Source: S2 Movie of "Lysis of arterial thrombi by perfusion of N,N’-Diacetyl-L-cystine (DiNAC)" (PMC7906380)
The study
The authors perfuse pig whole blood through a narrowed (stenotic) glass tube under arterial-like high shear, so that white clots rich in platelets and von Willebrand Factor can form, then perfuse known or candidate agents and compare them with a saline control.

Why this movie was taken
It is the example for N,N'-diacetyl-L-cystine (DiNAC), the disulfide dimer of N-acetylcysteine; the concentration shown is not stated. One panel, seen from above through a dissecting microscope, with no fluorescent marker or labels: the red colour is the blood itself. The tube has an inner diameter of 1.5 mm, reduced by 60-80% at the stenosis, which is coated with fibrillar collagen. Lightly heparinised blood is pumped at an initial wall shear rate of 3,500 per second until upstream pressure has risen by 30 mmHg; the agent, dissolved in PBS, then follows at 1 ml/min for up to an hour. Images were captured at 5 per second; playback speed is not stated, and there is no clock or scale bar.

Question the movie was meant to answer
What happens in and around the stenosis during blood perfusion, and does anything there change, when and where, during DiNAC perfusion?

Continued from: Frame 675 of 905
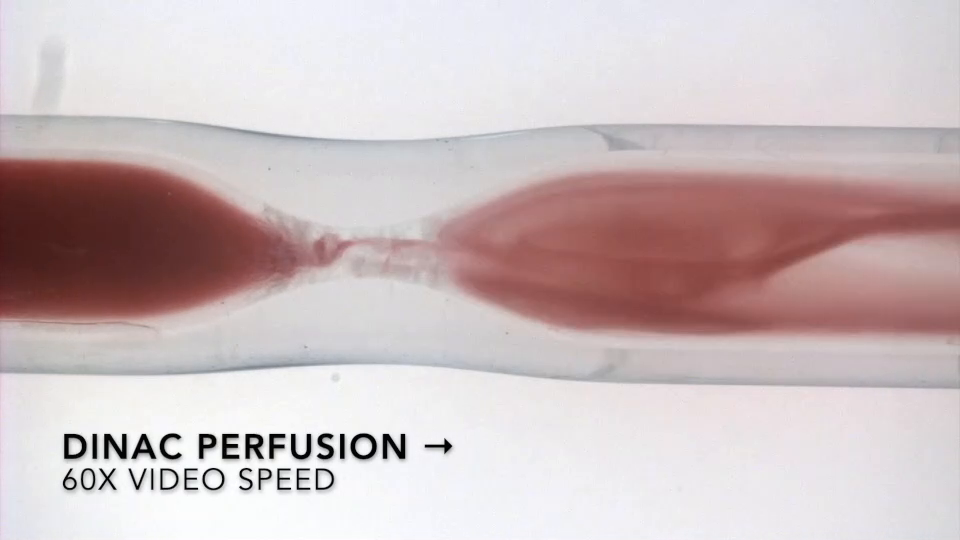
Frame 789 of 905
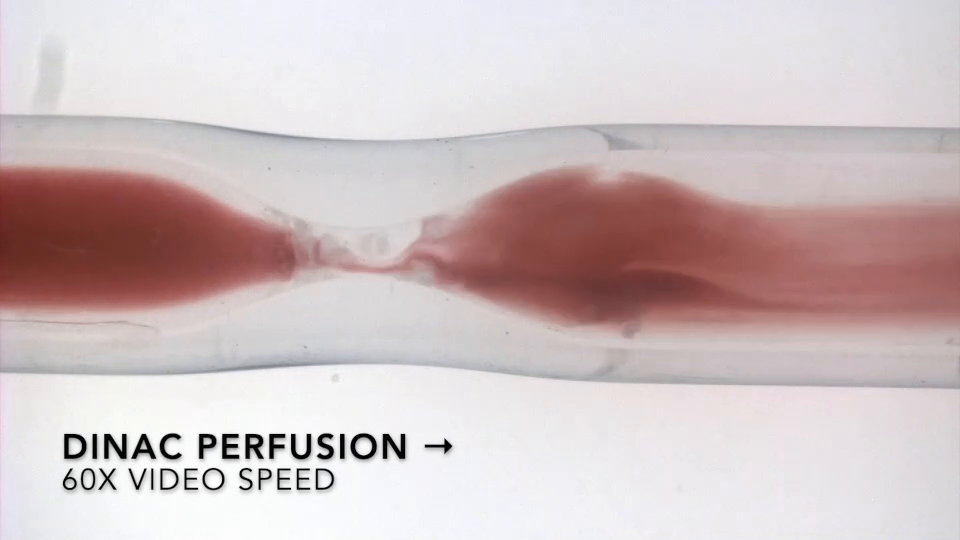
The platelet clot is now breaking apart and rearranging, although deposit still occupies much of the throat. For over a minute and a half the stream of red cells follows one wall past a bulky pale mass at the apex (assuming playback near 30 frames per second). Then, within about 4 seconds, that mass lurches to the downstream shoulder, the stream crosses to where it had been, and thinner pale deposit occupies the old path. Much of the displaced mass is itself lost from the shoulder near the end. Such a sudden slide suggests that its attachment failed as a unit, rather than that it wore away.

Fragments are already free before this slide. When the expansion clears, the body seen earlier still circulates on one side of the jet, and a second has appeared on the other side. A larger, irregular body, up to roughly 0.4 mm long if the lumen is 1.5 mm, then lingers there and drifts toward the wall as blood refills the space. These are probably platelet-VWF pieces held in the eddies beside the jet.

Fragmentation by weakened VWF bonds is possible some eight minutes after dilution, but clots also broke off in blood.

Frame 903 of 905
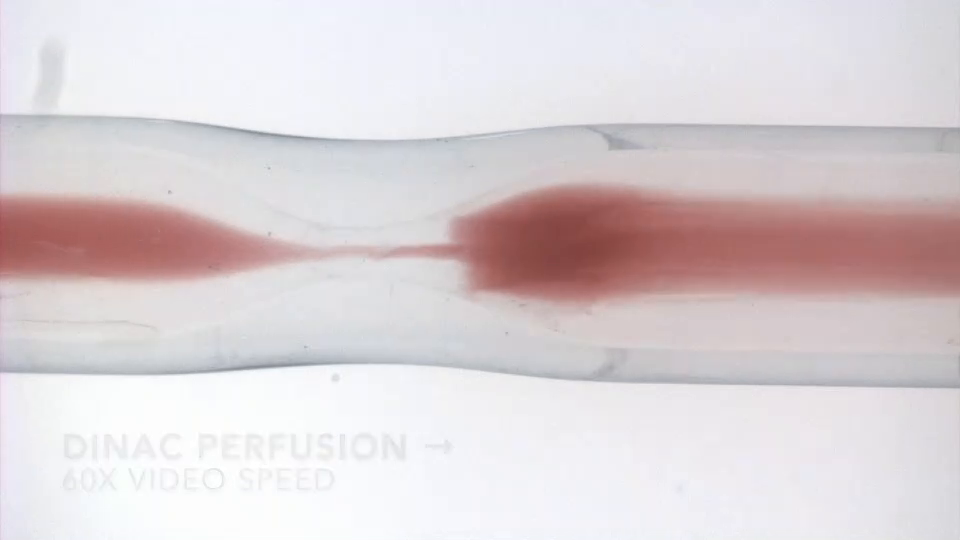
The throat has lost essentially all its visible platelet clot, so the breakup has ended in reopening. The apex masses shrink and shift first, then clear within seconds, leaving a compact pale plug at the upstream shoulder and a smaller piece on the wall beside it. The plug moves into the throat, where the red stream splits around it, and dwindles over the next minute or so (assuming playback near 30 frames per second) before disappearing; by the end both walls look smooth, about 12 minutes after dilution began. Grey bodies show repeatedly in the expansion during these losses, so piecemeal fragmentation is the main route, although the shrinking plug suggests that surface erosion contributes.

The red stream becomes nearly straight and central but stays thin, with clear fluid beside it, so its width does not report how open the throat is. It probably drains blood settled on the tube floor; the narrowing upstream column fits that.

DiNAC may have weakened VWF multimers or their bonds, but the mechanism is not visible. Unlike the earlier losses in blood, no regrowth follows, yet the perfusate now supplies few platelets. In the study's saline example, by contrast, clot still fills the throat after about an hour. That favours a drug effect, but one pair of different clots cannot exclude a weaker clot here.

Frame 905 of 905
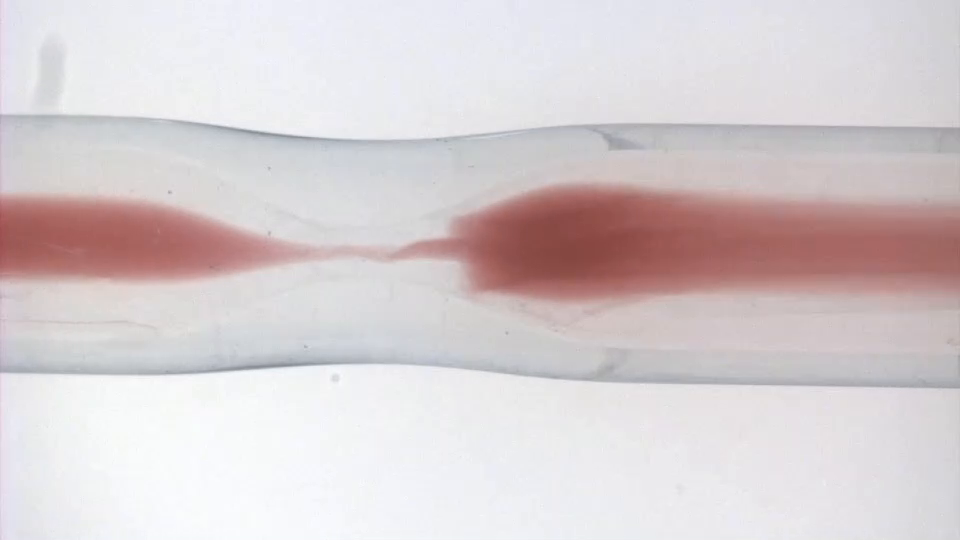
The throat stays open and visibly free of bulk platelet clot through these last few seconds (about 4, assuming playback near 30 frames per second), with no sign of regrowth. Red cells still cross it as a thin thread surrounded by clear perfusate. The thread bends slightly more where it meets the blood in the expansion, probably because of a small change in flow or in how the dense blood lies there, since no pale mass deflects it.

Faint, slightly uneven lines trace the walls at the shoulders, so a thin layer of collagen, VWF and adherent platelets could remain unseen. Such a layer might recapture platelets if blood returned, but that is not tested here.

The movie therefore shows a clot lost in stages during DiNAC perfusion. It does not show whether disulfide exchange in VWF, another action of DiNAC or drag caused the loss.

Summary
Times assume playback near 30 frames per second at the captioned 60x. In this type of system, collagen-bound VWF stretches under high shear, captures platelets through GPIb and builds a clot. Pale platelet-rich tufts are clear at the throat by about 7–8 minutes (frame 229), after a lag. Growth and loss then compete: one wall sheds near 9 minutes and again near 11 (by frame 343), and the other loses its whole apex fringe near 14 (before frame 457). Each loss takes seconds, and regrowth follows. Both walls are lined by 17 minutes (frames 507–517).

DiNAC solution begins diluting the blood near 18 minutes (before frame 541), unmasking bulky deposit around a patent channel. A small free body, probably a clot fragment, is circulating downstream by about 19 minutes (frame 575), while the bulk holds for about four minutes. The clot shifts or tears near 22 minutes (frame 673). More bodies then appear downstream, and the main mass slides off the apex near 24 (between frames 675 and 789). The rest shrinks to a plug that disappears by about 30 minutes (frames 903–905). Piecemeal detachment is the likeliest main route.

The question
During blood perfusion, platelet-rich clot forms at the stenosis, sheds and regrows (frames 229–517), while red cells still pass. During DiNAC perfusion, the clot does change: its bulk persists through frames 541–575, although a probable fragment is free by 575. It shows its first structural change in the throat by frame 673, breaks up and rearranges by 789, and is visibly gone by 903, about 12 minutes after dilution began.

The movie clearly answers whether, where and roughly when change occurs. It only partly answers whether DiNAC is responsible. Clot also broke off in blood, and flow and pressure are not shown. In the study's saline example, clot still fills the throat after about an hour, which favours a drug effect, but that is one comparison between different clots. The mechanism, including any action on VWF disulfides, is not visible.

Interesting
1. Clot sheds from both walls in sudden steps of seconds, then regrows on the same surfaces. Failure at or near the wall, with residual VWF and platelets keeping the surface adhesive, would explain both. The cycles are clear; the cause is a guess. Fluorescent platelets and VWF, with or without GPIb blockade after shedding, would test it.

2. Grey bodies circulate in the downstream expansion from about a minute into DiNAC, well before the throat deposit visibly breaks up, and larger ones follow (between frames 675 and 903). They are probably platelet-VWF fragments held in eddies, implying release of emboli rather than complete dissolution. Confidence is moderate to high that they are free fragments, low that DiNAC released the first. Downstream filtration, fragment sizing and VWF multimer analysis, compared with saline, would test this.

3. Red cells still pass as a thin thread after the throat clears, and blood lingers upstream, as it also does in the saline example. Settled blood may have made the clot's exposure to DiNAC uneven, delaying breakup. Layering is likely; its effect on timing is speculative. A side view, dyed perfusate and a vertical tube would test it.

